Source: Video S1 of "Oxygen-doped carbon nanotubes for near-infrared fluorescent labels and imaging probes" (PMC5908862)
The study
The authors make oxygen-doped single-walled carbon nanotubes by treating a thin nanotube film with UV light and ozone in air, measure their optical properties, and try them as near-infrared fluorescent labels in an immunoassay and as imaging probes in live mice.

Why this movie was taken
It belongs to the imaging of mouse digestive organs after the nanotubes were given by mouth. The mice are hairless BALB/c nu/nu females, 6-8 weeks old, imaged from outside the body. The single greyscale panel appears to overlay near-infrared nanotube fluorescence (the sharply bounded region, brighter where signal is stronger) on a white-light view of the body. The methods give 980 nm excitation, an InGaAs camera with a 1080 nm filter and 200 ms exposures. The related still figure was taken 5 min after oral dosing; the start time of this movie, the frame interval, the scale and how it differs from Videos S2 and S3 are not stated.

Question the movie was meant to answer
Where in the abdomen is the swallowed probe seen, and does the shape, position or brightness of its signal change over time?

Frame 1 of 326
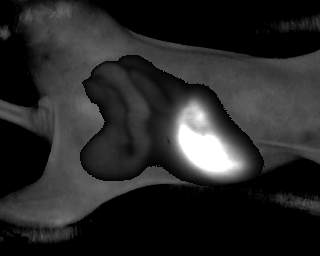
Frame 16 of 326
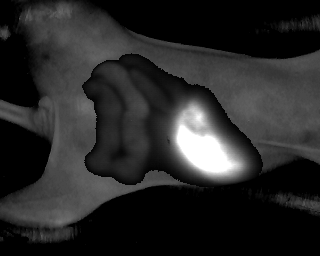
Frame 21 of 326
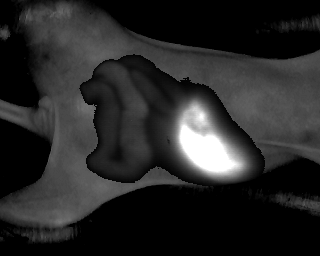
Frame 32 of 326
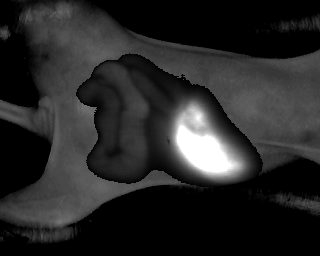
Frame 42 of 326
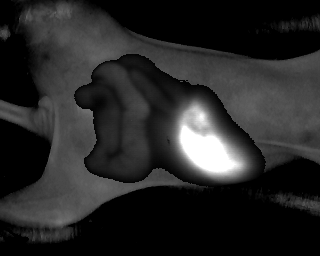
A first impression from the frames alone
Large transfers and smaller waves run in opposite directions through one stretch of bowel. Seen: at frames 1-21 and 261-297 the rounded lobe empties around the bend and the tailward band fills from the hairpin side. Between these events, dents in the same band run from the right-flank finger toward the hairpin, faintly near frames 50-64 and 93-102 and strongly near 140-149, with a two-step event near 216-226. Established: small intestine shows both propagating and mixing contractions, and retrograde contractions are known. Inference: if the bend joins the two limbs, this segment alternates forward bulk transfer with weaker retrograde or mixing waves. A bend that raises the load on the bowel could favour such reversal, but that is a guess.

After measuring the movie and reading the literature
Gut squeezes travel both ways through one loop
In one live mouse, dye-filled small intestine was emptied around a hairpin bend in one direction twice, and in between at least three squeezes ran the opposite way along the same stretch, but only one of them seemed to push contents back.

What could not be tested comes first. The movie cannot show that the two limbs join, which end is upstream, or that muscle rather than a neighbouring loop drives each notch. Nor does it show content returning in most reverse events: only 1 of the 4 named by the first reader is accompanied by a probable gain in the hairpin lobe together with loss from the band.

What is seen is opposite travel in one stretch of bowel. I put the three display palettes on one scale and mapped the loop along a centreline. In the second transfer a narrowed zone passes down the headward limb, round the hairpin and up the tailward band at about 2.7 pixels per frame. A guided track finds it at 26 of 26 points; an unguided search in the same window gives the same slope and beats a shuffled null, whereas a wider unguided search failed. The first transfer covers only the bend. The lobe loses signal in both transfers for all nine region choices; the band gains in nine of nine for the second but seven of nine for the first.

Between them, 3 of 4 named reverse notches have clear row-by-row delays: 93-102, 140-149 and 218-230, at 3.5-5.4 pixels per frame. The fourth, 50-64, is visible but its speed is not fixed. The 218-230 event is partly synchronous, and its upper part includes a brief opposite slope. A further reverse notch at 10-21 overlaps the first transfer. Other events do not travel one way: 176-178 is simultaneous and 28-37 diverges.

Event 140-149 stands out. The band loses signal in all nine region choices and the lobe gains above quiet fluctuation in seven, but only about a third of the loss reappears there. At 218-230 the lobe falls. I withdraw my statement that the band stays collapsed until the next transfer; it partly recovers near frame 243.

Ordinary bidirectional motility with local squeezes is the best reading, about 75%. Neither other movie repeats the full pattern: S2 is mostly one-way with antiphase patches, and S3 was only viewed. A role for the bend is untested.

The paper mentions intestinal contractile activity only, with one still and a supplement of spectra. Anterograde and retrograde contractions around emptying are already reported in isolated mouse small intestine. What remains is one in vivo example in one mouse.

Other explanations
1) Loop sliding or pressure from a neighbour. For: 176-178 simultaneous, lower part of 218-230 nearly so, no lobe gain at 218-230, possible overlap at 240-250. Against: row-by-row delay and band dimming at 140-149; delay at 93-102. About 15% as main cause; likely contributes to single events.
2) Standing segmentation only. Fits 176-178, divergence at 28-37 and antiphase patches in S2; does not fit the delays at 93-102 and 140-149. About 5% alone; probably coexists.
3) Mask/display artefact. Edge is an intensity contour and the finger has a flat cut-off edge near row 114. Against: narrowing and dimming also inside the mask; palette changes do not fall in 93-102, 140-148 or 218-230. About 3%.
4) Breathing or frame aliasing. A fast ripple exists. Against: notches are isolated and move a few pixels per frame. About 2%.
Separate question: reversed limb order (about 20-25%), which would make the large transfers the retrograde ones; not testable here.

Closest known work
Nearest: PMC10703907 (opened, passages): isolated mouse small intestine, net anterograde contractions before discharge then retrograde net contractions in discharge/after phases. Same: both directions in one segment around emptying. Differs: ex vivo, edge trackers and pressure, no bend. Left as new: only an in vivo example seen through the skin, in one mouse, with one wave followed round a hairpin.
PMC7966380 (opened): non-invasive mouse gut imaging, analward peristalsis and segmentation in vivo with space-time maps; no reverse travelling wave in the passages I read.
PMC4740389 (opened, passages): pacemaker model and diameter maps of mouse small intestine; waves commonly aboral.
PMC7817771 and PMC3989585 (opened, keyword passages only): returned only reference lists for retrograde travel, so not evidence either way.

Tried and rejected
My earlier wording that the band stays collapsed from 149 until about 255 is withdrawn: its signal rises from 29.3k (frame 225) to 37.3k (frame 243) before falling again, though part may be overlap. Unguided line fit to the whole path over 240-304 (r=-0.04), replaced by windowed fits. Inner-crease width (unreliable). Fixed-lag correlation in S2 (ambiguous). Block-shift p as proof of direction (also significant for the simultaneous event). Speeds in mm/s: scale and interval not stated.

